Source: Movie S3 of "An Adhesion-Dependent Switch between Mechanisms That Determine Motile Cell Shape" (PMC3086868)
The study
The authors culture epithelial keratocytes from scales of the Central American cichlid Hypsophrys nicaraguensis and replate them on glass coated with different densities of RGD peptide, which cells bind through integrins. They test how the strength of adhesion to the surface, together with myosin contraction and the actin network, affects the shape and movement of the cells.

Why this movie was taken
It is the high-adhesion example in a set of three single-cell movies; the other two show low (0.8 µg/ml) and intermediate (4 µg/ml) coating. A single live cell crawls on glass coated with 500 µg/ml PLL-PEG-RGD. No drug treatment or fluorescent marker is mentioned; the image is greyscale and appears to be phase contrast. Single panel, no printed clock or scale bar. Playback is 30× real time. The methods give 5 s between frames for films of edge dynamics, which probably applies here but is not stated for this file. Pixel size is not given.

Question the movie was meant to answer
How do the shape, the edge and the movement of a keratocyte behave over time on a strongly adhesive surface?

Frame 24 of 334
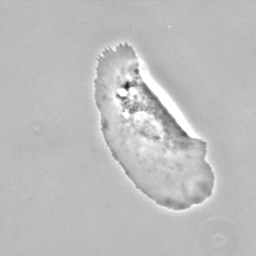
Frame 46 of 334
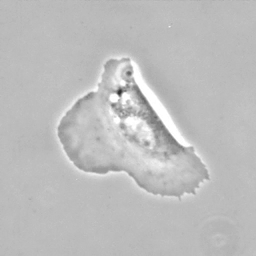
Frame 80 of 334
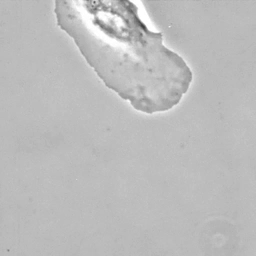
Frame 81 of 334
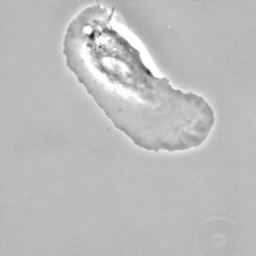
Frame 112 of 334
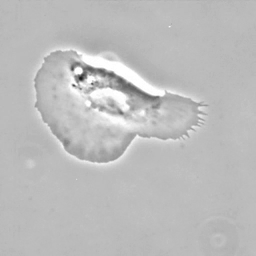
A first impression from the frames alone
New lobes may tend to ignite where the lamellipodium is narrowest. Seen: several new bumps or lobes appear where the margin lies close to the cell body: beside the body at 24-39, beside the vesicles at 86-96, at the vesicle-side corner at 191-200, near the former notch at 210-219, and at mid-front at 286-295. The long outlying flanks are stalled or toothed at many of these times. The notes say only that the starting site is not fixed. Inference: a short distance to the body could favour restart through monomer supply, lower local membrane tension, fewer old adhesions or a young actin network. The 181 lobe fits less clearly.

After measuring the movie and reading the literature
New lobes mostly avoid the wide flanks
In two fish skin cells crawling on very sticky glass, 13 of 14 hand-marked new bulges of the front edge began where the edge was closer to the cell body than its median, but they did not reliably begin at the narrowest spot, and simply starting near the middle of the front would explain this as well.

A keratocyte on very adhesive glass advances by lobes that start, sweep along the edge and stall. The first reader proposed that lobes start where the lamellipodium is narrowest. As a rule this fails; a looser statement survives in two cells.

The main tests against it come first. In Movie S5, a second cell, six hand-placed starts have a mean width rank of 0.37, where 0.5 is chance (p = 0.15); one starts at a wide corner, rank 0.76. Two stricter versions of that test looked significant but are void, because several sites were matched to the wrong stretch of edge. In S3 a count with no hand picking asks how often stalled edge, away from any active lobe, begins to protrude. From narrowest to widest quartile the fractions are 0.021, 0.033, 0.013 and 0: the narrowest quarter is not special. The automatic start detector averages 0.39, or 0.28 after suspected artefacts are dropped.

In favour, eight hand-placed starts in S3 average 0.18 (p = 0.0004), with 5 of 8 in the narrowest quarter. The five the reader listed average 0.07, the other three 0.37, so the list favoured good cases. My picks were not blind, and at 4 of 8 sites the edge was already moving when measured.

What survives is avoidance of the wide parts. Over both cells 13 of 14 hand-placed starts lie below the median width, and automatic onsets are absent from the widest quartile in S3 and from the wider half in S5. The onsets cluster into few events, so this describes two cells and no wider group.

The cause is untested. Distance from the body centre ranks lower than width (0.10), so starting near mid-front explains the sites at least as well. A bias left within body-facing edge (0.23, p = 0.003, S3 only) keeps a true width effect possible. My measure of time since last protrusion was unreliable. I infer, without seeing it, that recent protrusion and old adhesions silence the flanks; this fits the authors' favoured idea that mature adhesions draw polymerization activators from the edge. They also assume that monomer and tension equalise through the cell, against the reader's local-supply idea.

Figure 2 of the paper probably shows this cell, mirrored, and its velocity map already places wave starts mostly mid-front. What is left as new is only the width comparison, and it is weak. Deciding it needs many cells, models separating width, centrality and elapsed time, and local Rac activation.

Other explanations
1. Short margin-to-body distance itself favours restart (monomer supply, tension): about 12%. For: 5 of 8 S3 starts rank 0.03-0.14; body-facing 0.23. Against: 3 of 8 S3 starts (0.31-0.44) and 4 of 6 S5 starts (0.37-0.76) are not narrow; no peak in the narrowest quartile. The paper assumes monomer and tension equalise across the cell.

2. Notch or concave curvature: about 10%. For: curvature mean rank 0.28, p 0.016 in S3. Against: driven largely by 212 (0.03); p 0.08 on body-facing edge.

3. Time since last protrusion: about 13%, untested in effect. The measured ranks were low (0.26, p 0.008, meaning recently active edge), opposite to a refractory rest period, but 4 of 8 sites were already moving when measured and most values were 0-3 frames, so I do not trust the number either way.

4. Selection and segmentation: about 15% for the whole bias. Non-blind picks, loose body outline that sometimes includes halo, few events, one failed S5 test. Against: automatic counts in both cells leave the widest quartile empty.

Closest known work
Nearest opened: PMC3086868 (source). Same: protrusion waves at high adhesion, probably this very cell, with start positions plotted along the edge. Left as new: only the comparison of start site with local width, weak and from 2 cells. PMC3914813, Formation of Transient Lamellipodia (passages opened): excitable lamellipodia from random supercritical nucleation; no link to distance from the body in the passages read. PMC5039689 and PMC6799977: abstract openings only; no start-site rule seen. From memory, not found by search and untested: a 2017 Barnhart paper on adhesion-dependent wave generation, probably the promised model, which may already contain this.

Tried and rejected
Segmentations in checks failed and were replaced. A gained-area birth detector gave artefacts or missed clear lobes. Events at 267 (top-border sliver) and 305 (rear release) rejected. Second lobe at about 46-50 treated as spread of the first. Rear-to-front length does not predict starts on the whole front (0.57), though within body-facing edge it ranked 0.29 (p 0.018). The S5 comparisons with cut-off 0.0 and 0.5 are withdrawn because sites snapped to the wrong edge. 'The narrowest point ignites' is rejected as a rule.

